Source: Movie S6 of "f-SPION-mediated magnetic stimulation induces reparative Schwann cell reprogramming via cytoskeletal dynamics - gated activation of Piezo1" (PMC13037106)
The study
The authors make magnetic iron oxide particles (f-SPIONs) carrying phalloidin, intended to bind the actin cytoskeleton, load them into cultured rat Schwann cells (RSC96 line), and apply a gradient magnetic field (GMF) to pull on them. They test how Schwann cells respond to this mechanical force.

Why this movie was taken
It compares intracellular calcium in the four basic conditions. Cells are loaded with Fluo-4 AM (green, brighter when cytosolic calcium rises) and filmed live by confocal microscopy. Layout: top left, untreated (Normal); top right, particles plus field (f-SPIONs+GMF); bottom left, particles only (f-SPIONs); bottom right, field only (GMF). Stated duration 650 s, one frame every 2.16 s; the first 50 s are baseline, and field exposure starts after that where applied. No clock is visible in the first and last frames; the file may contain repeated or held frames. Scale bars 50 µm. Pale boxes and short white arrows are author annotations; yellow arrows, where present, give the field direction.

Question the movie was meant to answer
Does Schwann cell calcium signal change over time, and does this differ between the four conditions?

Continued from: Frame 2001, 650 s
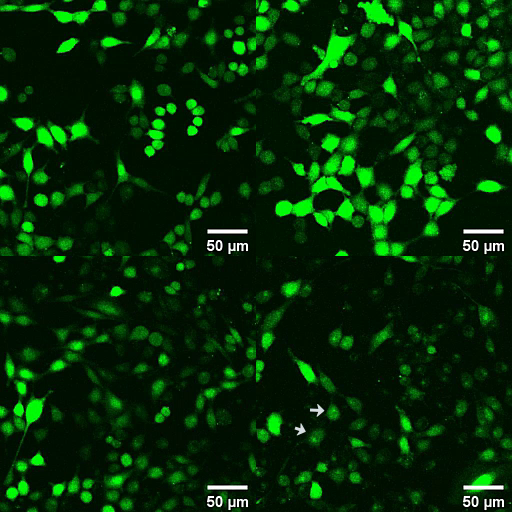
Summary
Resting Schwann cells keep cytosolic calcium low by balancing entry and leak against pumps. The movie tests whether pulling on actin through bound particles upsets that balance. Each recording apparently plays in turn at about fourfold speed while the others are held near their final state.

Untreated cells (0–161 s) mostly hold or lose Fluo-4 signal, though some small rounded cells brighten between about 105 and 125 s. Cells with particles and field (162–323 s) are steady until the field is marked on at 178 s. Lower-cluster cells then brighten at staggered times, some within 10 s, and the group plateaus from about 240 s, with separate transients in single cells at about 263, 303 and 317 s. Cells with particles alone (325–486 s) show an early, modest gain in many cells that fades into general dimming. Field-only cells (488–648 s) show brief gains in a few cells, then dim. No population shows a spreading wave. Strained actin probably increases calcium entry or store release, but neither the force nor the channels are visible.

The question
Yes for Fluo-4 signal, with limits for calcium itself. Only particles plus field gives widespread, lasting brightening: 43 of 113 measurable cells end more than 25% above their own start, against 8 of 94 untreated, 3 of 119 with particles alone and none of 94 with field alone. Compare the lower clusters at 176, 258 and 323 s. In both single-ingredient controls the median cell ends near 68% of its start. This supports a response needing both ingredients. In the authors' companion movies, 70 of 86 and 56 of 93 cells given particles plus field end this much brighter, so the rise repeats in other fields. The movie shows one field of view per condition, saturated cells, non-ratiometric dye and probable focus drift, so the size of the calcium rise and the role of force remain uncertain. The held opening images are not baselines.

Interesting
First, pulled cells respond unevenly: half the lower cells end more than 25% brighter, against about a quarter farther up, where many dim. Particle load, local force or cell contacts could set sensitivity. The unevenness is clear; its cause is a guess. Measuring iron per cell, mapping the field and blocking gap junctions would separate these.

Second, a slow group rise lasting minutes coexists with transients of one to three minutes in single cells. Gradual actin remodelling, store-operated entry or slowly inactivating Piezo1, known in other cells (PMC6128688), could explain the slow part, and repeated release and pumping the transients. I am fairly sure of the kinetics, not the mechanism. In companion movies, particles plus field brighten few cells with cytochalasin D (19 of 96) or anisomycin (8 of 100) and none of 143 with GsMTx4. That fits a need for dynamic actin and stretch-gated channels, though these drugs have other effects. Calcium-free medium, store-operated channel blockers and field-off recovery would test it further.

Third, brightening pulled cells become more compact and gaps widen. This could be calcium-driven contraction, but narrowing and process loss without a pull make focus drift or rounding plausible. My confidence is low. A ratiometric sensor with z-stacks, a membrane marker and myosin inhibition would help.

